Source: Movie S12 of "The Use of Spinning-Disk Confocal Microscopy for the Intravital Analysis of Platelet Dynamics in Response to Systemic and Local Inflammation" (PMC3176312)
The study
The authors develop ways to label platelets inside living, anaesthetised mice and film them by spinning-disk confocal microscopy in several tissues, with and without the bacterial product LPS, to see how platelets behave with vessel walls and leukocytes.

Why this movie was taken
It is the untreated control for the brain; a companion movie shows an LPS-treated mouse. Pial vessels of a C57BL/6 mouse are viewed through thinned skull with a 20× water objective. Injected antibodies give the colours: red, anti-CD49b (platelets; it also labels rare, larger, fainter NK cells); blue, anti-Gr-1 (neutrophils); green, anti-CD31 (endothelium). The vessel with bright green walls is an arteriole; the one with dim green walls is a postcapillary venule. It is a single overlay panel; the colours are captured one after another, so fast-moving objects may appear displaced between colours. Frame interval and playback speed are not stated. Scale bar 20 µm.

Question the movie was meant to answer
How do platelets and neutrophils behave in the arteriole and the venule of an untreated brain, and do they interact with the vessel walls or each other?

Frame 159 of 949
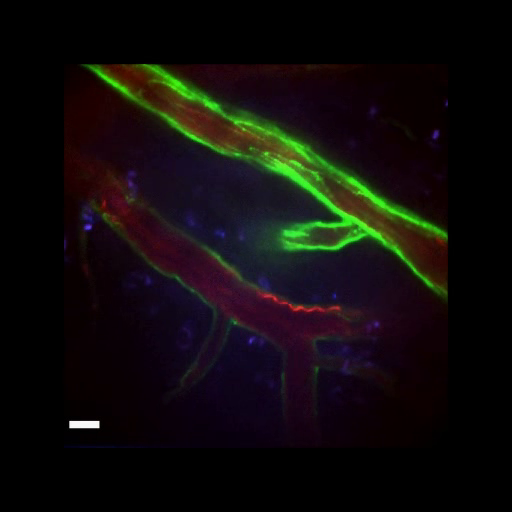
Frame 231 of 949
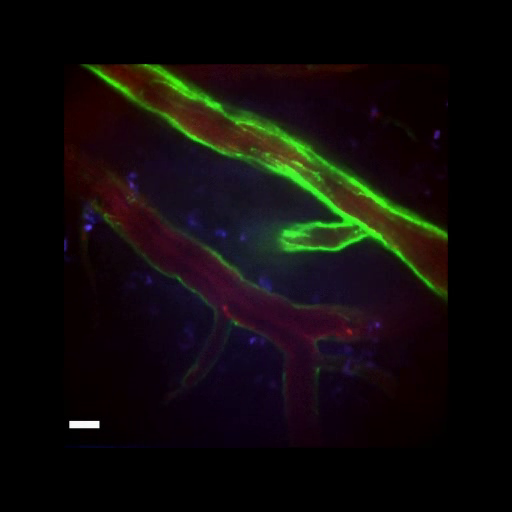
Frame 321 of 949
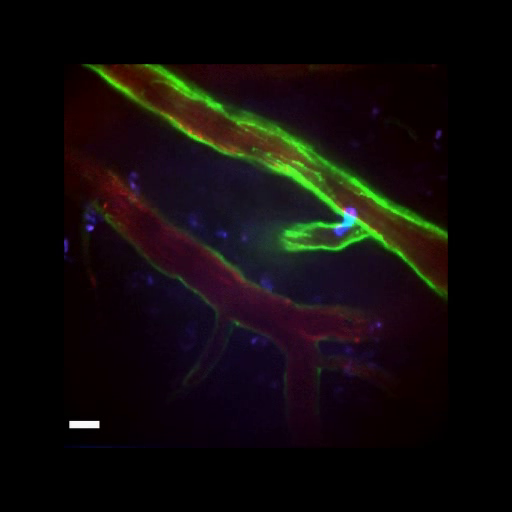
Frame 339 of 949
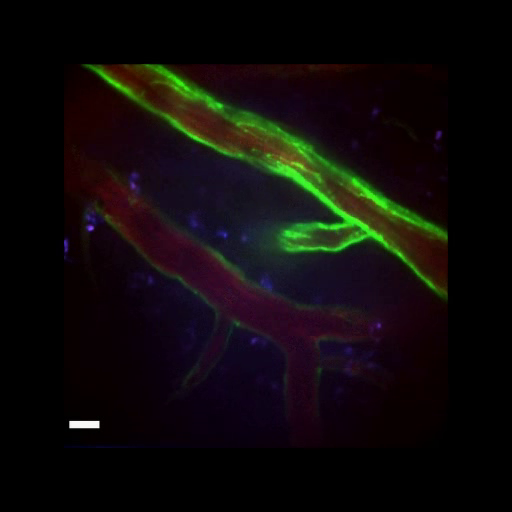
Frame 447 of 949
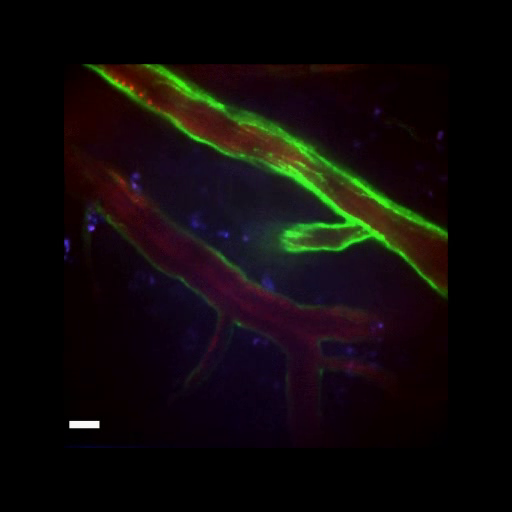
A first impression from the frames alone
A neutrophil drapes across an arteriolar flow divider, pauses and leaves with CD49b signal at both ends. Seen: a bent Gr-1 signal about 22 µm long spans arteriolar lumen, wall outline and side branch for three acquired images with less than 1 µm movement, then leaves no label. CD49b signal lies at its ends and departs with it. Known: neutrophils are much shorter when round, and arterioles usually support little leukocyte adhesion. Inference: the cell was probably folded and stretched over the wedge by opposing drag. The acute branch angle suggests, but does not prove, flow toward the wedge from the side where it points. Carried platelets are possible; spectral spill and sequential channel capture are not excluded.

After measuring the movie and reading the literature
White blood cell paused at arteriole fork
Once in one untreated mouse, a bent white-blood-cell signal carrying three small platelet-marker spots sat still at the fork of a fast-flowing small brain artery for three images in a row, then was gone; what held it was not tested.

Arterioles usually carry white cells past too fast to hold. In this movie one stopped: one event, in one mouse, in 162 acquired images. What made it stop was not tested. Flow direction, depth, cell number and adhesion are all unmeasured.

Seen: in three consecutive images (321, 327, 333) a bent Gr-1 signal lies over the tip of tissue between the arteriole and its side branch, its ends over the two lumens. With the scale bar measured at 29 pixels it is about 23 um long and 160-168 um2, agreeing with the first reader and correcting my draft. It shifts by no more than 0.5 um, outlines overlap by 90% and 93%, and in the next image it is gone. The images are distinct. Four other images show faint Gr-1 streaks along the arteriole, as expected for cells that pass. From typical exposure times the hold probably exceeded a second, but the interval is not stated.

The CD49b signal is three spots, on the upper arm and concave flank rather than at both ends. All three are present in 3 of 3 images with the cell and 0 of 158 without it. About half of the cell is nearly free of red, which argues against spill. Platelets are likeliest; the cell's own CD49b is possible. Platelet trains nearby are common in this vessel and show no shedding.

The main evidence against the proposed story is size. The signal covers roughly 1.5-3 times the area of well-labelled rolling cells in the cremaster movie (53-104 um2). Display settings differ and the blue is saturated, but two touching cells remain a serious rival, as does a Gr-1-positive monocyte. The fold by opposing drag needs flow toward the wedge. Vessel width gives only weak, mixed support, so I put that mechanism at 35%.

The source paper does not report it. Figure 5, opened, shows this field without the cell, and its legend says adhesion is markedly absent in untreated pial vessels. An independent mouse study saw no arteriolar leukocyte interactions at baseline. The nearest known result is red cells lingering at arteriolar fork tips in vivo; tumour cells also arrest there. What remains new is a Gr-1-positive leukocyte signal doing so in uninflamed brain. It did not recur: 0 of 1 comparable movies, S13. It is a real pause worth a targeted look, not evidence for a general capture site.

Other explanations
1. Two touching leukocytes, one per vessel or in line, about 35%. For: area 1.5-3 times single rolling cells. Against: no clear gap in blue (saturated, so a weak test), both vanish together, constant outline.
2. Projection: cell above or below the septum rather than across it, about 25%. No z data.
3. Adhesion alone, with the bend coming from the cell's own spreading rather than opposing drag: about 40% as the cause of the hold; not testable here.
4. Ly6C+ monocyte rather than neutrophil, about 20%: Gr-1 antibody also binds Ly6C (established) and Methods list Ly-6C in the brain far-red channel. It could also help explain the size.
5. Spots are the cell's own CD49b rather than platelets, about 20%. Wall-resident platelets: against, 0 of 158 other images have all three.
6. Spectral spill or overlay colour, about 5%: red is near background in 46-63% of the blue area and varies while blue is steady; compression may distort brightness.
7. Repeated frames, <2%: images differ.
8. A passing cell that only looks still, <2%: passing cells give faint streaks.

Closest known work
Nearest: PMC13351919 (opened, passages): red cells linger at the apex of arteriolar bifurcations in vivo and are slowed by contact with the apex. Same place; differs in cell type, and no leukocyte hold appears in passages read.
PMC8636484 (opened, passages): tumour cells reside and arrest at the carina, in vitro and in mice; different cells, large vessels.
PMC3610295 (opened, passages): mouse pial vessels at baseline or sham show venular rolling only and no other leukocyte interactions in venules or arterioles. This speaks against such holds being common.
PMC7220926 (opened, passages): neutrophils choosing branches at capillary forks by chemotaxis; not arteriolar flow.
PMC5193324 (opened, nothing relevant). PMC4208634 (abstract only): modelled leukocytes rarely approach arteriolar walls.
Left as new: one Gr-1+ leukocyte signal, with CD49b spots, held at an uninflamed arteriolar fork. Not found in eight searches, which cover only titles and abstracts of open papers.

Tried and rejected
Scale: the first bar reading was wrong, and my by-eye 38 px was also wrong; 29 px adopted. 'Shorter than the reader said' is withdrawn.
Two-cell test by width and blue along the midline: inconclusive, because blue is saturated and the midline is branched.
Platelets shed by the cell: bright arteriolar red trains occur in about 13 of 162 images, including 321 and 333, so no link can be claimed.
315 streak as this cell's arrival: it extends to both sides of the fork and similar streaks occur without a hold; undecided.
Flow direction from bead trains: one exposure gives no direction. From calibre: weak and mixed.

